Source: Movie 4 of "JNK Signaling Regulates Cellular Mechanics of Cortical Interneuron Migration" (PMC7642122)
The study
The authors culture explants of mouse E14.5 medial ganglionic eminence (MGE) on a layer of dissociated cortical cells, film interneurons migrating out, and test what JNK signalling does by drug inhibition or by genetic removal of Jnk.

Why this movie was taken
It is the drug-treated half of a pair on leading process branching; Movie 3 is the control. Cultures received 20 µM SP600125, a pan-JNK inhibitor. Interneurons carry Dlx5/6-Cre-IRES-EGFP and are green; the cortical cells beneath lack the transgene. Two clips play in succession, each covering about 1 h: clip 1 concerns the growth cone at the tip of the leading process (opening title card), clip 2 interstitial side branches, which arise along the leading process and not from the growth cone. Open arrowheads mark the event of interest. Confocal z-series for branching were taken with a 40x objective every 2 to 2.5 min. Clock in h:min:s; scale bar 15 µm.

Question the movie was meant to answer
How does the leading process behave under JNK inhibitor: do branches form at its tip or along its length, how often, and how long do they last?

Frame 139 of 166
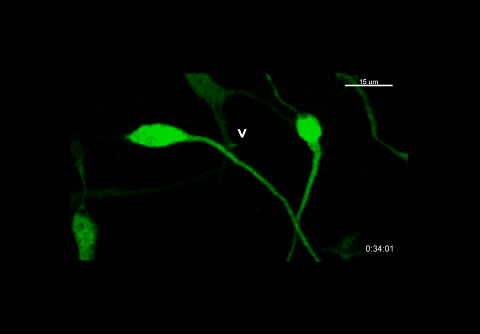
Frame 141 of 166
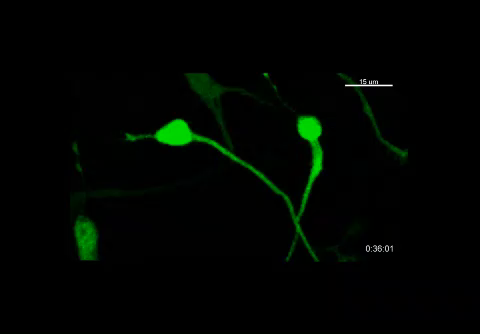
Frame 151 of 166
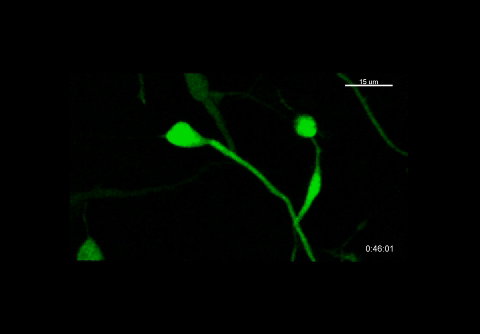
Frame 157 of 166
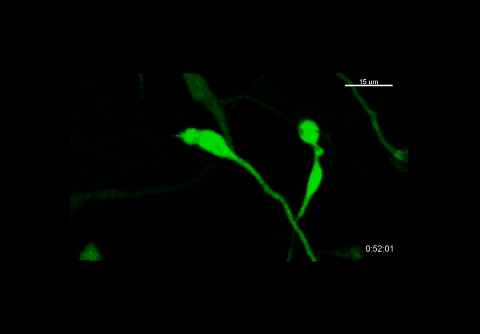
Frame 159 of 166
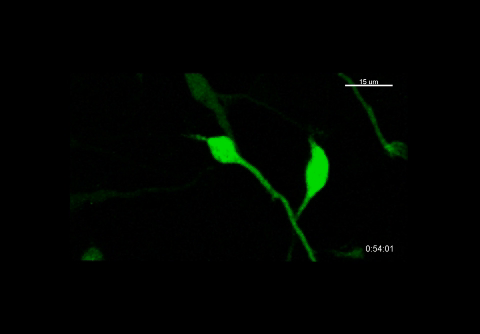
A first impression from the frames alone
Swelling runs ahead of a stalled nucleus, slips back, then the soma jumps within one interval. Seen: between 36 and 46 min the swelling moves from about 11 to 18-19 µm ahead while the soma stays put and the neck thins to a thread; the gap then narrows to about 15 µm and the soma jumps about 12 µm between 52 and 54 min. Established: in other migrating interneurons the swelling normally carries the centrosome and Golgi that lead nuclear movement. Inference: the swelling can travel as a cytoplasmic mass not coupled to the nucleus, with coupling restored by a threshold event. Whether JNK inhibition causes the long wait cannot be told here.

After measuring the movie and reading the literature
Cell front bulge leads, retreats, then nucleus follows
In a drug-treated migrating neuron a bulge of cytoplasm moves ahead of the cell body, slips back about 3 micrometres and is then joined by the cell body in one jump, but one untreated neuron in the same paper does nearly the same, so the drug is not needed to explain it.

A migrating cortical interneuron moves in steps. It pushes a bulge of cytoplasm, the swelling, into its leading process; then the cell body follows. The first reader saw, in one SP600125-treated cell, the bulge run ahead, slide back, and only then the cell body jump.

Two tests are missing. No organelle, myosin or tension marker was imaged in this cell, so coupling and cause are untested; and nobody has counted how often control swellings slip.

The pixels support the observation. The bulge's centre moves from 11 µm ahead of the soma at 38 min to 20 µm at 46 min, then the gap falls to 15 µm at 52 min, at three thresholds. About two thirds of the narrowing is the bulge moving back, 3.3 µm; the rest is the soma starting forward. Between 52 and 54 min the two merge: the largest body's centre shifts 12.5 µm, though this mixes soma with bulge, and the rear edge moves 7.5 µm.

A clear slip occurs in 2 of 5 cells measured: this one and an untreated cell in Movie 3 clip 2. That control separates at 20 min, reaches 17.0 µm at 34 min, slips back 3.3 µm and merges by 42 min. A treated cell in Movie 5 is weak, about 1.8 µm. The other cell in this clip and the Movie 9 treated cell do not show it. The neighbour's separate phase, 14-16 min, lies between the paper's means of 11.3 min (control) and 18.3 min (treated). So nothing about the excursion requires JNK inhibition.

Some results point the other way. The soma rests for 38 min or more, nearer the treated mean pause of 40.7 min than the control's 31.2, so a drug effect on waiting stays open. The swelling reaches further than either published mean. The control comparison rests on one cell, whose track is noisier.

That a swelling travels while the nucleus stays is the ordinary description of nucleokinesis here and elsewhere. Mechanical uncoupling cannot be told from cytoplasmic GFP; the paper addresses centrosomes directly, and in Movie 9 one soma enters its swelling with the centrosome behind. A threshold trigger is not shown: in both clear-slip cells the gap is shrinking when the jump comes. Tension-triggered jumps are reported elsewhere.

Against the source paper, the nearest work opened, only the small backward slip is left as new. Recoil, neck shortening or, in this cell, obstruction at a crossing process could explain it. Extended Data Fig. 1-1 was not opened.

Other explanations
1. JNK inhibition uncouples the swelling from the nucleus and lengthens the wait (about 10% for this cell). For: centrosome in a formed swelling about 30% of the time under SP600125 against about 74% in controls (Fig. 6E); in Movie 9 clip 2, 1 of 1 cell measured, the soma enters the swelling with the centrosome behind; long soma rest here. Against: an untreated cell shows the same slip, and the separate-swelling phase is no longer than its 20 min. Not testable here: no organelle marker.
2. Threshold or tension trigger for the jump (cannot tell). PMC11790904 reports tension-triggered somal translocation in olfactory interneurons. Here, and in the Movie 3 control, the gap is falling when the jump comes (2 of 2 clear-slip cells), against a simple distance threshold; a delayed response to peak stretch is not excluded.
3. Swelling blocked by the other cell's crossing process (about 10% as a contributor, not exclusive). The crossing stays near y 215-219 px and the swelling's front reaches 211 before retreating. One cell; obstruction not tested.
4. Drift, focus or display artefact (below 5%). The crossing point and soma stay in place while the swelling moves, and three thresholds agree.

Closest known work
Nearest: PMC7642122 (source, opened by passages). Same: swelling-then-soma cycle, longer swelling duration under SP600125, centrosome often absent from swellings. Left as new: only the 3 µm backward slip of the swelling before the jump, in 2 of 5 cells. It cites Nakamuta et al. 2017 (not opened) for the centrosome moving from the swelling back into the cell body after DOCK7 knock-down.
PMC4522564 (opened by passages): MGE cells with swelling and nucleus separated by constricted regions, centrosome able to leave the perinuclear zone, nuclei moving forward and backward; no swelling-distance time course found.
PMC5532600 (review, opened by passages): dilation, nuclear elongation, nuclear movement; retreat not found.
PMC11790904 (opened by passages): tension-triggered somal translocation in olfactory interneurons; no retreat of a swelling found.
PMC10695954 (opened by passages): centrosome enters swelling, nucleus follows and compartments merge.

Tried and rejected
Drug-caused long swelling phase: not needed for this cell (14-16 min against about 20 min in one control cell), but the soma's 38 min or more of rest leaves a drug effect on waiting open. Threshold artefact: rejected, three thresholds agree. Retreat wholly due to soma advance: rejected, about two thirds is slip. Automatic swelling values at 30-36 min were meaningless and discarded. In Movie 9 the two-body distance picked up the arrowhead and label, so only times with soma and swelling as the two large bodies were read. Movies 6 and 8 too sparsely viewed to score. Movie 5's control clip was viewed but not measured.

